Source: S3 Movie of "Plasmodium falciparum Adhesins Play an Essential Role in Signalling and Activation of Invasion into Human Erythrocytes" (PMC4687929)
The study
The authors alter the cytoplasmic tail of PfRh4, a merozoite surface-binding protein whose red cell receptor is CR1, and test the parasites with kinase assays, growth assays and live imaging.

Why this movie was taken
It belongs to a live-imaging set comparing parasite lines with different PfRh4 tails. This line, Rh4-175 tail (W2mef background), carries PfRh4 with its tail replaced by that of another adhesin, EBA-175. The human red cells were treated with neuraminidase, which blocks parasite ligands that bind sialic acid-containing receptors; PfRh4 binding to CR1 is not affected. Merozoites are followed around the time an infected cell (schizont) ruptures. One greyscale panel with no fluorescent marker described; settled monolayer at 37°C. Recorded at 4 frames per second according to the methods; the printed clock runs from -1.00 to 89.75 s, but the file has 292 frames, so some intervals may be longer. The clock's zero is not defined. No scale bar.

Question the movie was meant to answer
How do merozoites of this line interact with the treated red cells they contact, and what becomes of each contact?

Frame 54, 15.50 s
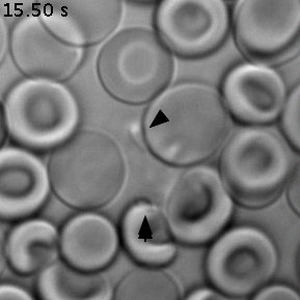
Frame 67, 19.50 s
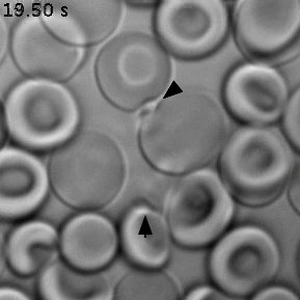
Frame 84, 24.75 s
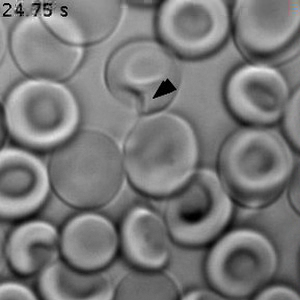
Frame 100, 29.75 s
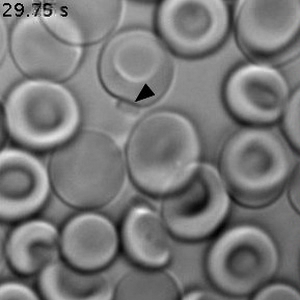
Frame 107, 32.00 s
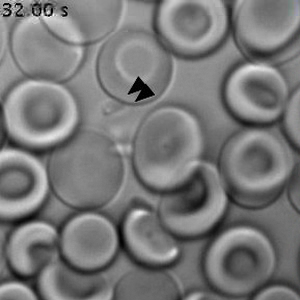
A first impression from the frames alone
Deep host buckling unfolds over seconds without visible entry, suggesting a pulling force that fades gradually. Frames show: the rim kinks as a merozoite arrives (about 18.25-18.5 s), becomes a deep groove (24.75 s), and the whole cell buckles (26.5-27.25 s). The ring-shaped centre is back by about 29 s, with no entry and no later crenation. Established: a passively released red cell membrane recovers shape in a fraction of a second. Inference: unfolding over about 2-3 s means the load was let down slowly, by stepwise bond loss or a motor stalling, rather than the parasite snapping off. Strong motor-driven wrapping may therefore occur in this line without the step that commits to a tight junction, which would place the tail-swap defect after force generation. One event in one film cannot assign the cause to the tail.

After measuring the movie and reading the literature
Red cell folds over parasite, then reopens
In one event in one film, a red cell beside a malaria parasite folds across its whole width and opens flat again over about 2.5 seconds with the parasite still overlapping or beside it in the image, and the parasite does not get in.

The tests that would decide the mechanism (height-resolved imaging, motor block, passive release of the same cell) cannot be run on these files. What follows rests on one event.

A merozoite lodged between two pale red cells first dents the rim of the target-shaped cell, then a few seconds later lies in a sharp groove. Within about a second the groove becomes a fold across the whole cell, which also shifts and darkens in outline, as if tilted. The fold is strongest near 26.5 s. Crease contrast falls from 69 to 19 grey levels by 28.0 s and to zero by 29.25 s. The upper rim is back at rest by about 29 s, overshoots, and settles by 31.5 s. No entry or crenation follows. The observation is confirmed.

The clock drops a quarter second after each fourth frame, and three abrupt-looking steps cross those gaps. The opening is gradual between gaps, but exponential and linear fits are equally good.

The parasite overlaps the folded cell, then sits at its rim, and a gap appears only after the crease has gone. So, in projection, it did not snap off and leave the cell to relax. That supports one half of the inference. The other half, a slowly released pull, is untested. One measurement went against my own first reading: the dark spot at the parasite's end hardly moves from 28.0 to 29.75 s, while the rims travel. The cell seems to draw back past a nearly still parasite, rather than the parasite gliding out. Settling of a tilted cell could account for much of the time. The neighbour's part is not excluded, because tracking it failed.

The premise was too strict: red cells recover within hundreds of milliseconds after a 5 s load, but 0.1-3 s is reported for loads up to 120 s.

That the tail swap acts after force generation is not supported by this film. Nearly all of 57 scored contacts of this line on treated cells deform weakly or not at all, with about one extreme case by eye; wild-type-tail parasites on treated cells also rarely deform strongly, yet invade. Deformation without entry is known from blocked parasites and from motor studies.

None of three companion movies, scanned at every fifth frame, repeats the event. One has a cell that bends and stays bent, another a cell that turns on edge and returns over about six seconds. There is no second movie of this line. It is one vivid example of a known behaviour.

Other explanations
1. Load let down by bond loss or a stalling motor (about 15%). FOR: recovery takes about 2.5 s, whereas red cells squeezed for 5 s recover within hundreds of ms (PMC5324053). AGAINST: no force readout; rate law not separable; whole-cell movement confounds it.

2. Parasite gliding to the rim and so unloading the cell (about 10%). FOR: its outline shifts leftward between frames 89 and 93 by eye; the paper says merozoites move over the surface. AGAINST: the spot moves at most 2 px in x from 28.0 to 29.75 s.

3. Neighbour collision alone (about 8%). FOR: the large pale cell moves and abuts the rim. AGAINST: the groove forms around the merozoite. My attempt to track the neighbour's edge failed (values jump), so this is not excluded by measurement.

4. Pure passive slow membrane recovery (about 5%). FOR: 0.1-3 s is reported for loads up to 120 s. AGAINST: a load of seconds should recover at the fast end.

5. Video artefact (about 2%). Missing frames exaggerate three jumps, but the crease also falls between gaps.

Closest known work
Nearest: PMC4344246 (opened). Same group and scale; deformation lasts a fraction of a second to several seconds, in waves; strong deformation remains without invasion when Rh5-basigin or AMA1-RON2 is blocked; cytochalasin D removes it. Left as new here: only one timed unfolding with the parasite's position, in a tail-swap line.

PMC7644091 (opened): 'Type C', deformation without internalisation, in motor mutants and controls; those events were selected by echinocytosis, absent here.
PMC13212327 (opened): review tying deformation to gliding.
PMC5324053 (opened): passive recovery times of red cells; no parasite.
PMC7269671 and PMC6030552 (abstracts only): simulated bond-driven deformation and alignment; motor needed for invasion.

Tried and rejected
Correlation with the resting cell during the event: arrowheads dominate. Gradient edge finding: jumped between edges. Separating exponential from linear recovery: fits equal, frames missing. Frozen codec blocks as cause: median 4-9% unchanged blocks. Tracking the neighbour's edge: failed. A timing control in the companion movies: related tilts and folds but none matched. Parasite sliding as the cause of opening, my first draft: lowered because the dark spot was stationary from 28.0 to 29.75 s.

